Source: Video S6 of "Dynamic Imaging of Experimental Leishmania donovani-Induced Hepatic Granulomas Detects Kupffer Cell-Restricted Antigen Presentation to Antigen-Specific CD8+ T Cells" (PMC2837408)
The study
The authors infect mice with L. donovani, a parasite that lives inside liver macrophages, and use confocal and intravital 2-photon microscopy to study granulomas (clusters of immune cells around infected cells) and the behaviour of transferred CD8+ T cells.

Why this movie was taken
Two kinds of memory-like CD8+ T cell were transferred in equal numbers into one mouse infected 14 days earlier with PINK, an L. donovani line expressing ovalbumin. OT-I cells (Hoechst, blue, blue tracks) recognise an ovalbumin peptide; F5 cells (CFSE, green, green tracks) recognise an influenza antigen. Fluorescent nanobeads (red), injected before infection, label liver-resident macrophages and are used to mark the granuloma core. Single panel, extended-focus view of z-stacks. The methods give stacks 20-35 µm deep about every 15-30 s; the printed clock runs from 0 to about 33 min 50 s. Scale bar 47 µm. Not every small blue spot is necessarily an OT-I cell.

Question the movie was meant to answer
How do T cells with and without their specific antigen move in and around a granuloma in the same liver?

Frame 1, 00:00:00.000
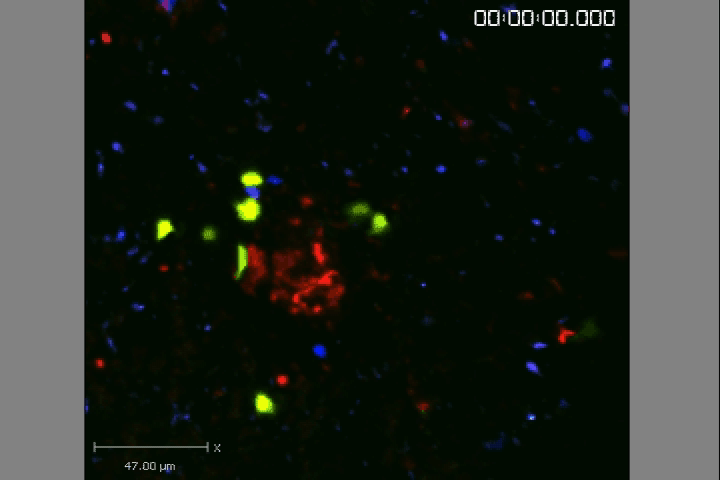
A hepatic granuloma is a defence built around infected Kupffer cells, the macrophages that line the liver sinusoids and in which L. donovani lives. In other work, these macrophages fuse tightly into a core and a cellular infiltrate surrounds it [PMC5793367], with T-cell cytokines helping macrophages kill the parasites. CD8+ T cells would arrive through the sinusoids, respond to inflammatory and adhesive cues whatever their specificity, but signal through their receptor only where a cell presents their peptide on MHC class I. Comparing OT-I with F5 cells in one liver therefore separates antigen recognition from general recruitment.

At day 14, the bead-loaded macrophages have condensed into a patchy core about 40 µm across, while a few isolated bead-positive spots, probably single Kupffer cells, remain in the surrounding tissue. F5 cells already lie close to the core, and one is flattened along its edge, so reaching a granuloma does not require cognate antigen. Few Hoechst signals are convincing OT-I cells: one candidate sits between two F5 cells near the core, a smaller one lies just beside it, a rounded one lies beyond the opposite side and another is far out in the tissue. Most of the smaller specks also glow in the other channels, so they are probably autofluorescent. One frame cannot show whether any cell is arrested or crawling.

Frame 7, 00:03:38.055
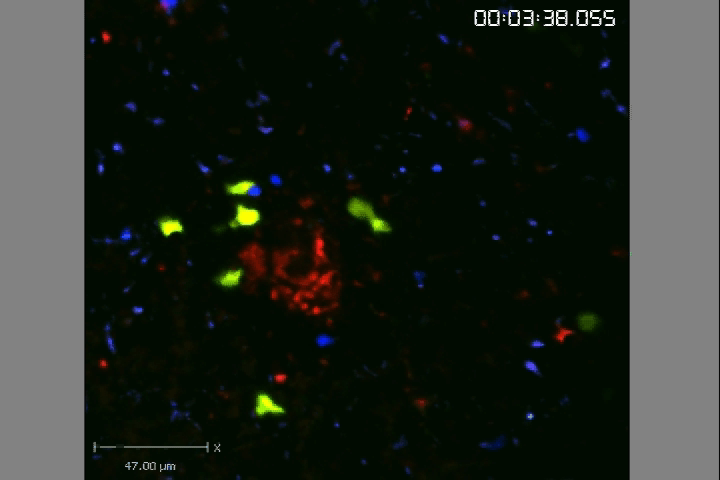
The F5 cells behave as actively crawling lymphocytes, and contact with the core does not hold them. The F5 cell flattened against the bead-loaded macrophages stays there for about two minutes, then becomes compact and slides along and off the edge, ending about 8 µm away with most of that travel in the last 90 seconds. This brief stay fits adhesion without a sustained receptor stop signal, as expected if no influenza peptide is presented, though one cell cannot prove it. The uppermost F5 cell shifts about 6 µm and flattens beside the OT-I candidate; other F5 cells stay near their places but change shape, probably through actin-driven probing.

The OT-I candidate beside the F5 cells barely moves. The one beyond the core changes shape and shifts about 4 µm toward it while the macrophages keep their positions, supporting a live, motile cell. Antigen-dependent arrest cannot yet be separated from ordinary pausing.

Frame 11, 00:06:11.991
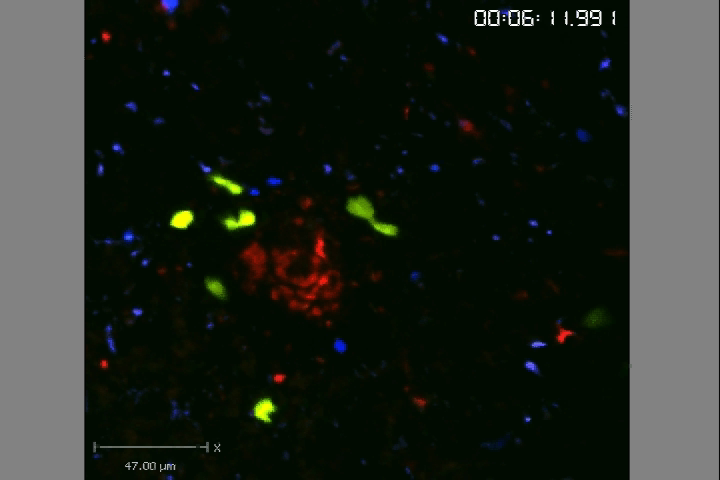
F5 cells keep probing and moving short distances around a stable macrophage core, as expected for lymphocytes that adhere to their surroundings without receiving a lasting stop signal. The F5 cell that slid along the core first keeps a process pointing back toward the macrophages, then withdraws it and moves about 5 µm farther out within a minute, before nearly pausing. The uppermost F5 cell stretches between two opposing processes, then loses the one beside the OT-I candidate and ends as a slim cell about 6 µm away; that contact was probably incidental. The outermost F5 cell on that flank instead moves about 6 µm inward, so there is no common direction.

The OT-I candidate beyond the core travels about 7 µm in 2.5 minutes, obliquely outward. Its earlier approach therefore did not become an arrest, perhaps because it met no cell presenting enough ovalbumin peptide. The other OT-I candidate stays put but looks smaller, possibly from a change of depth, so its pause alone does not show antigen recognition.

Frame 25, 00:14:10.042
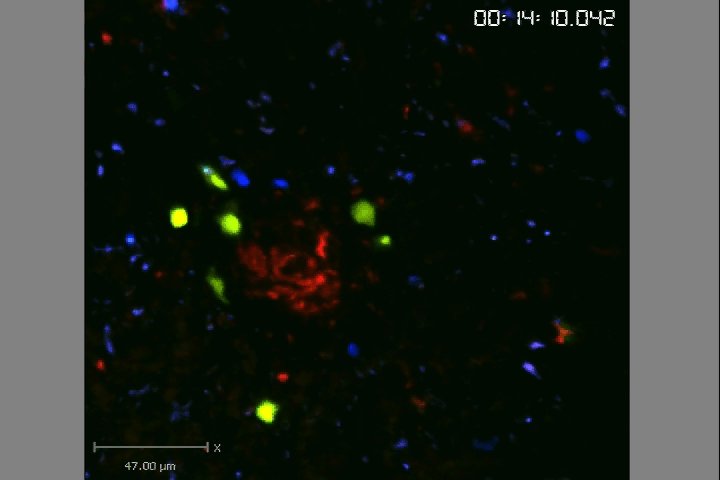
F5 cells near the core mostly enter a slow phase, while one farther out turns back to a lone macrophage; a non-cognate T cell can therefore pause locally and still patrol. The middle F5 cell on the crowded flank, two-lobed at first, shifts about 6–7 µm away from the macrophages by 9–10 minutes, then rounds up by about 11. Across the core, two F5 bodies that looked joined part by 9 minutes; they were probably touching cells, one then shrinking as it leaves the imaged depth. The faint F5 cell, which lay beside an isolated bead-positive macrophage at the start and had drifted off, reverses at about 9 minutes and crawls about 17 µm in five minutes to overlap it again, possibly along a sinusoid.

The OT-I candidate that had stayed put now moves 7–8 µm in an unusual way: its Hoechst signal becomes two spots joined by a thin strand at 7–8 minutes, and the new spot grows as the old one empties, leaving one body by 9 minutes. This fits one cell pulling its nucleus through a narrow gap. It then holds beside the uppermost F5 cell for five minutes. The candidate beyond the core slows, drifting about 5 µm in eight minutes without touching bead-labelled macrophages, so slowing alone does not reveal antigen recognition.

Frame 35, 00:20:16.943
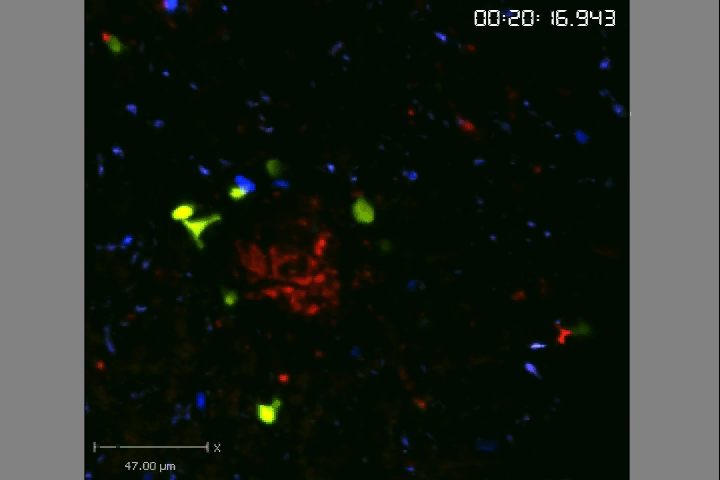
The F5 pause near the core proves reversible, as expected for adhesion without a lasting receptor stop signal. The middle F5 cell, rounded at 14 minutes, pushes a thin curved process away from the macrophages and stretches to about 20 µm; its contents then shift into the front, leaving a three-pronged body beside the outermost F5 cell, about 14 µm from its start. Actin-driven protrusion followed by rear contraction would explain this. The F5 cell that began flattened on the core's edge, now the lowest on the flank, comes back about 8 µm toward it and twice sends a process to within a few micrometres of the bead-loaded cells before withdrawing it.

The uppermost F5 cell crawls about 11 µm, meeting and sliding along the OT-I candidate, which shifts only about 3 µm. That candidate's persistence fits antigen-dependent arrest, but no bead-labelled macrophage is visibly engaged. The candidate beyond the core dims but stays within about 2 µm, probably pausing deeper in the stack. Another OT-I cell rises into view some 45 µm from the core and begins crawling closer.

Farther out, the F5 cell at the lone macrophage backs off the way it came, while another appears overlapping a different bead-positive macrophage. Such brief encounters suggest scanning. A dim F5 cell also emerges beside the uppermost one. The large F5 cell across the core barely moves, so even non-cognate cells differ widely.

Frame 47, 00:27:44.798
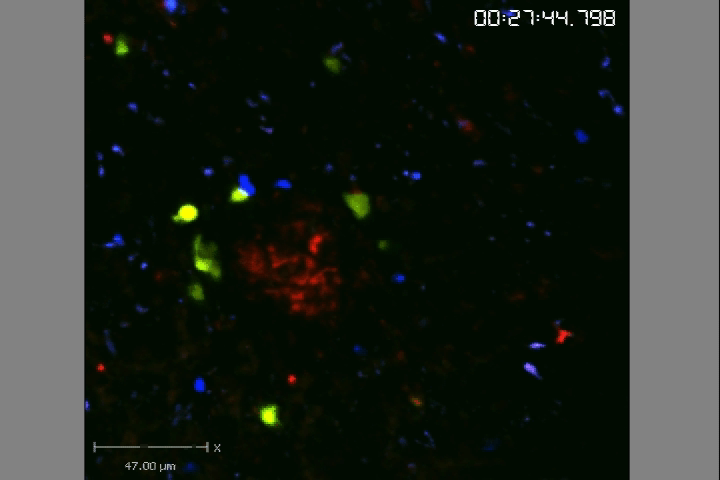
The F5 cells remain mobile scanners, and the middle cell shows that patrolling can reverse. Its three prongs collapse into one long body that runs back along the core's flank, its bright part travelling about 15 µm and leaving a thin tail. From 24 minutes a dimmer lobe spreads beside it, reaching about 5 µm from the bead-loaded cells before drawing back. This could be its own broad front, but the lowest F5 cell had faded and stretched up to just this spot, and the lobe stays distinctly dimmer, so two F5 cells meeting is at least as likely. Another dim F5 cell appears below them after 26 minutes. The F5 cell at the distant lone macrophage crawls off and disappears.

The dim F5 cell that had emerged near the uppermost one crawls about 18 µm past the core's outer side by 21:51 and stops there until 23:13; at 24:21 it is gone and a similar cell sits 43 µm away.

The uppermost F5 cell stays with the OT-I candidate, their signals overlapping midway before separating again. A non-cognate cell can therefore linger too, weakening arrest alone as evidence of antigen recognition. The OT-I candidate beyond the core remains dim and still, while a different OT-I cell on another side moves about 5 µm toward the core without reaching it. The newly risen OT-I cell crawls about 10 µm closer, then slips back.

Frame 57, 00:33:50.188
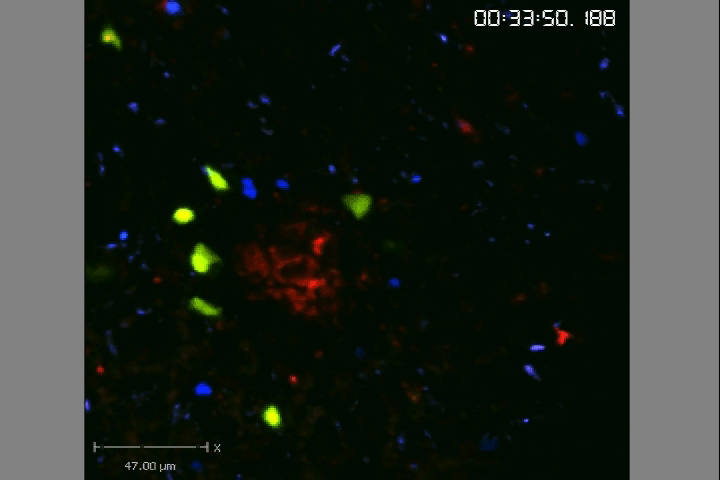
The uppermost F5 cell ends its long stay beside the OT-I candidate, showing that the pairing was reversible. It stretches while still touching, comes free by about 32 minutes and finishes as a slim, polarised cell about 12 µm away. The OT-I candidate shifts only 1–2 µm and becomes two-lobed, either one cell changing shape or two overlapping cells. This contrast fits antigen-dependent arrest, but no bead-labelled partner is visible and several F5 cells are equally still.

The middle F5 cell draws its tail into a compact body, and the dimmer lobe pointing toward the core shortens. The dim F5 cell lowest on the flank brightens, elongates and ends about 7 µm from its start, supporting movement up through depth. Farther out, the F5 cell that appeared 43 µm beyond its predecessor leaves its resting place after 28 minutes and crawls about 27 µm by 30:14, at over 20 µm/min in the last minute, then vanishes, probably out of depth. Another F5 cell moves onto a lone bead-positive macrophage, and a dim one appears well outside the flank by 33 minutes. The OT-I cell approaching the core creeps only about 2 µm more and stays outside it.

The core remains stable, so T cells rearrange around fixed macrophages. With so few OT-I candidates, this field suggests, but cannot prove, antigen-specific behaviour.

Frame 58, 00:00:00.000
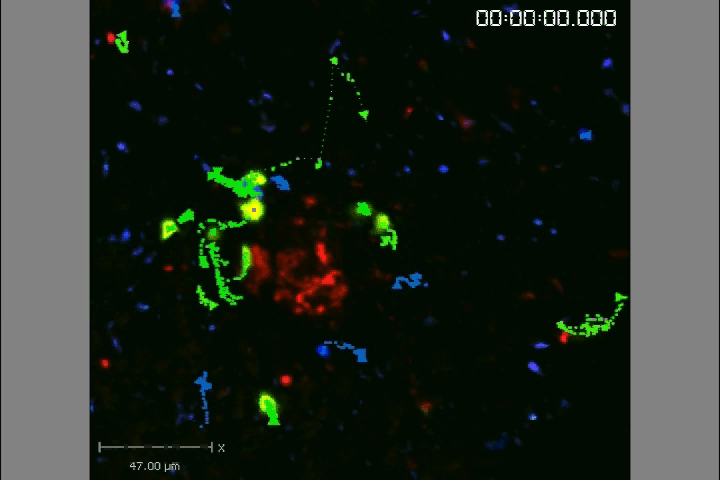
Over the whole half hour, OT-I and F5 cells both combine local confinement with short crawling excursions, so antigen specificity does not divide them into arrested and mobile groups. No new time has passed: the clock has restarted, with tracks added that summarise the earlier movement. The F5 cells leave looping, reversing paths along the core's flank, consistent with scanning. One track starts at the core's edge, runs down the flank and returns to beside the middle cell's final position, which favours two F5 cells meeting there. Around the distant lone macrophage, the F5 track lingers in a tangle before leaving, about 25 µm away, so that pause was transient.

Two OT-I cells nearest the core end within 2–4 µm of where they began, as expected for antigen-dependent arrest. Three others end roughly 10–16 µm from where they began, perhaps because they met too little presented peptide. A sixth, far from the granuloma, moves only about 1 µm, so stillness also occurs where no bead-labelled macrophage is near.

One widely spaced F5 track jumps about 43 µm. A similar dim cell sat at each end about a minute apart, but no passage was visible, so rapid transport in a sinusoid and a linking error are both possible.

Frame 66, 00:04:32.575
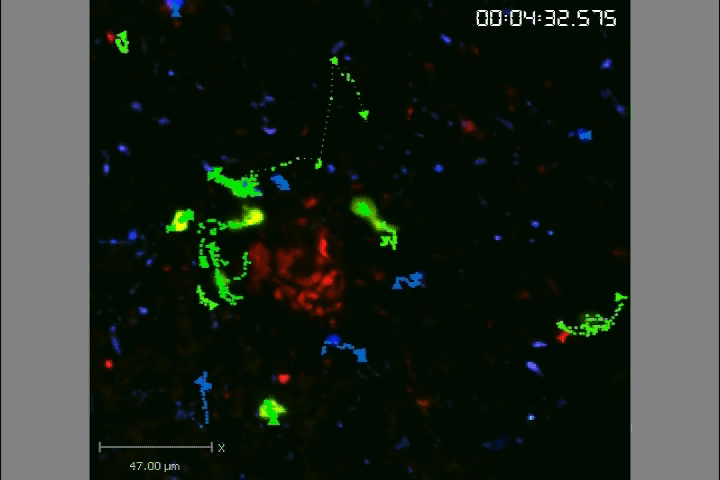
The early departure of an F5 cell from the core now looks like the first leg of a longer patrol, as expected for a T cell that adheres but gets no lasting receptor stop signal. This is a replay of the opening minutes with completed tracks overlaid, so it adds identity and path rather than independent evidence. The cell stays against the bead-loaded macrophages for about 90 seconds, then slides along and off their edge, ending about 13 µm from its start at roughly 5 µm/min. Its curved path could follow a sinusoid wall or the granuloma margin.

The OT-I cell just beyond the core also moves, about 6 µm obliquely toward the macrophages, along the start of a track that later turns away. Lack of arrest therefore fits not having met enough presented ovalbumin peptide, although antigen itself is not visible.

The outermost F5 cell crawls about 6 µm inward, while the two across the core become joined, probably by touching. Track marks hide the uppermost F5 cell and its OT-I neighbour.

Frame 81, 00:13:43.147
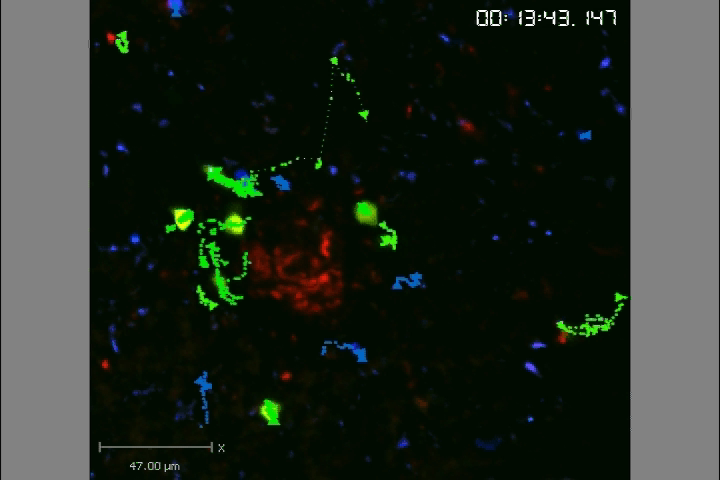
The middle F5 cell shows that the non-cognate slow phase near the core is a burst followed by a pause. It stays lobed until about 7.5 minutes, stretches into a bar while its mass shifts about 7 µm away from the macrophages by 9–10 minutes, then rounds up by about 11 and holds for roughly three minutes. Retraction toward a new front, followed by loss of polarity, probably explains this. This is still the replay, not independent evidence.

The OT-I cell just beyond the core moves about 9 µm along its outward-leading track, fastest in the first two minutes, so nothing here suggests lasting arrest. The Hoechst signal beside the uppermost F5 cell strengthens after 9 minutes and persists, though tracks partly hide it; the unmarked first pass showed this to be the cell moving its nucleus through a constriction.

Across the core, the joined F5 bodies separate, and one fades by 13:43. Separate track clusters support two touching cells, one probably leaving the imaged depth. The macrophage core stays in place.

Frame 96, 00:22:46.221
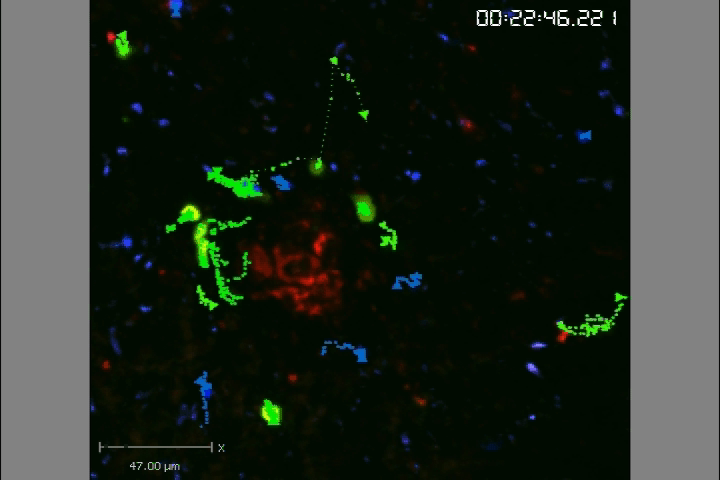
The replay confirms a second patrolling F5 cell, while the middle F5 cell changes direction by repolarising. A dim F5 cell emerges near the uppermost F5 cell before 19 minutes and crawls about 20 µm past the core's outer side between 19:22 and 21:51, roughly 8 µm/min on average, with a slow start and a faster finish, then stands still to 22:46. CD8+ T cells patrolling the sinusoids of immunised mice average about 6–9 µm/min in other work [PMC3743839], so this looks like ordinary crawling, probably in a sinusoid. It follows the first leg of the widely spaced track, so that leg is real movement.

The middle F5 cell stretches away from the macrophages, gathers its contents at the front by 20 minutes, then turns sharply beside the outermost F5 cell. By 22:46 it is a 19 µm body running along the core's flank. A new actin-driven front probably replaces the old one, perhaps where a sinusoid bends or branches.

A Hoechst-labelled cell rises onto the distant OT-I track by about 20 minutes and crawls some 9 µm along it in the direction of the crowded flank, slowing after 21 minutes. An OT-I cell can therefore still be searching more than 40 µm from the bead-loaded core.

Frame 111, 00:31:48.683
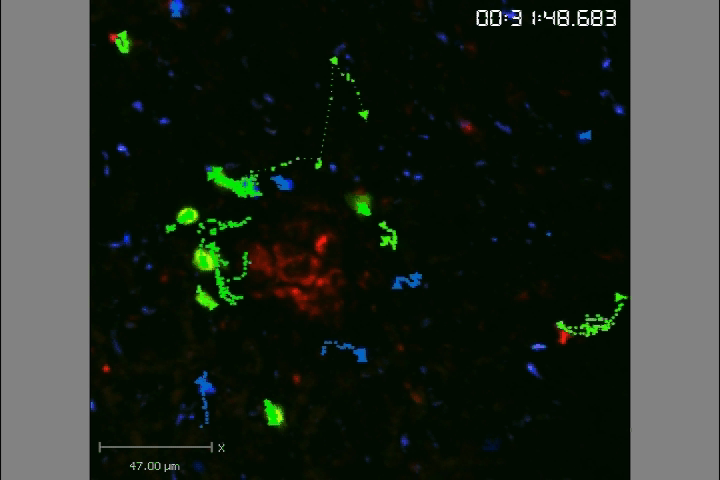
The far-ranging F5 cell's 43 µm jump is faster than any crawling seen here. A dim cell sits at the near end until at least 23:13, neither end holds one at 23:54, and a similar cell is at the far end by 24:21. If they are the same cell, it averaged at least about 38 µm/min, suggesting brief detachment into sinusoidal flow and re-adhesion; in other work, liver CD8+ T cells can move at bloodstream velocity [PMC3743839]. No transit is visible, so replacement through depth remains possible. The cell pauses until about 28 minutes, then crawls about 27 µm along the onward track, reaching over 20 µm/min, and disappears by 30:54, probably out of depth.

Beside the middle F5 cell, the dimmer lobe that reaches toward the core coincides with the lowest cell's track, so it is probably that cell drawing alongside rather than the middle cell's own foot. The middle cell meanwhile draws in its tail and becomes compact, as does its outermost neighbour, and a third, separately tracked F5 cell brightens below them. The uppermost F5 cell shifts back along its track, away from the OT-I cell, supporting a reversible stay. The bead-loaded macrophages hold their positions.

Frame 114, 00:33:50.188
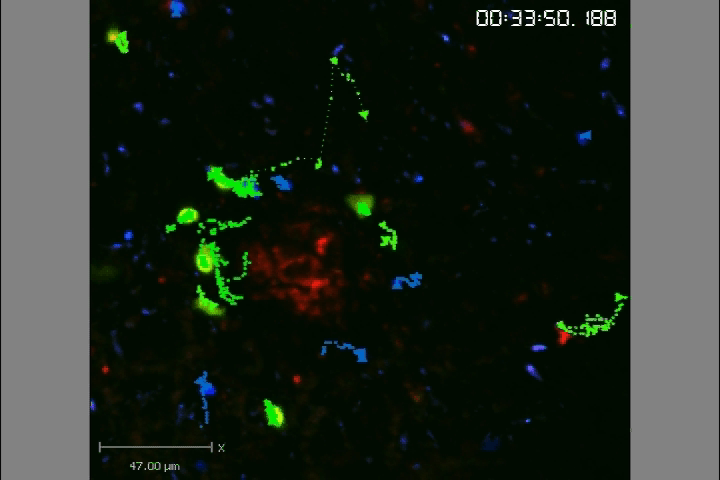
The granuloma ends as it began, a fixed macrophage core with F5 cells still probing around it, so neither proximity to the core nor lack of cognate antigen has set one lasting behaviour. This closes the replay, so it is not independent evidence. The lowest F5 cell on the flank broadens and shifts about 3 µm, dimming slightly, probably as it crawls obliquely through depth. The middle and outermost F5 cells stay compact and nearly in place.

Farther out, an F5 cell's signal spreads over a lone bead-positive macrophage, consistent with scanning contact, though in a depth projection they could lie one above the other. A dim F5 signal well outside the flank persists from about 33 minutes, probably a cell entering the imaged depth.

The tracked OT-I cells show no clear displacement, but two quiet minutes cannot distinguish antigen-dependent arrest from the pauses F5 cells also make.

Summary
In infected liver, bead-loaded macrophages form a granuloma core that attracts T cells; in other work, T-cell cytokines help them kill parasites. Here the core stays in place for 34 minutes while T cells rearrange around it. The F5 cell flattened on its edge stays about two minutes, slides off, then comes back along the flank and extends processes toward the core at 16–19 minutes. Several F5 cells slow or round up by 11–14 minutes. The middle one then stretches outward to about 20 minutes, turns and runs back along the flank; the dim lobe seen beside it from 24 minutes is probably the returning edge cell. This fits actin-driven crawling without a lasting receptor stop signal. Another F5 cell stays beside an OT-I cell and detaches by about 32 minutes.

OT-I cells are mixed. Two near the core end within 2–4 µm of where they began, although one first shifts 7–8 µm, apparently squeezing its nucleus through a gap. One beyond the core travels about 13 µm by 14 minutes, then stays put and dim. A separate OT-I cell ends about 9 µm nearer the core, and another rises into view at about 19 minutes and crawls about 16 µm before slipping back. The second half is a tracked replay of the same recording.

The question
Partly. F5 cells reach the granuloma, touch its edge briefly and often crawl, reverse or leave, as the frames from 0 to 3:38 and 14:10 to 27:44 show, so recruitment needs no cognate antigen. The two OT-I cells near the core are confined (0, 14:10 and 33:50, plus the compact replay tracks), as expected for antigen-dependent arrest. However, three other OT-I cells move, one far from the core holds still throughout, and the large F5 cell across the core shifts only about 3 µm. One steady OT-I cell lies 2–3 µm from a small, faint bead-positive spot; the other shows no bead-labelled partner. With about six tracked OT-I cells in one field and no view of antigen, the movie suggests a difference but cannot establish it.

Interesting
First, one dim F5 cell crawls at about 8 µm/min and stops; it is last seen at 23:13, and a similar cell appears 43 µm away by 24:21, at least 38 µm/min if it is the same cell. It later crawls at over 20 µm/min. Detachment into sinusoidal flow and re-adhesion could explain the jump, but identity is uncertain (low confidence). Faster imaging with labelled plasma and sinusoids would test it.

Second, F5 cells concentrate on one flank, where two cells reverse along their paths, and none visibly enters the bead-loaded core. The pattern is clear in this field; vessel layout, adhesion molecules or chemokines could cause it. Vessel labelling, serial-section staining and integrin or chemokine-receptor blockade could separate these causes.

Third, F5 cells pause at or overlap isolated bead-positive macrophages; one leaves its macrophage, returns about 17 µm to it, overlaps it for some minutes and backs off again. They may survey single Kupffer cells without antigen, though depth projection could mimic contact (moderate confidence). Three-dimensional contact times, compared with randomised positions and with infected versus uninfected macrophages, would test this.

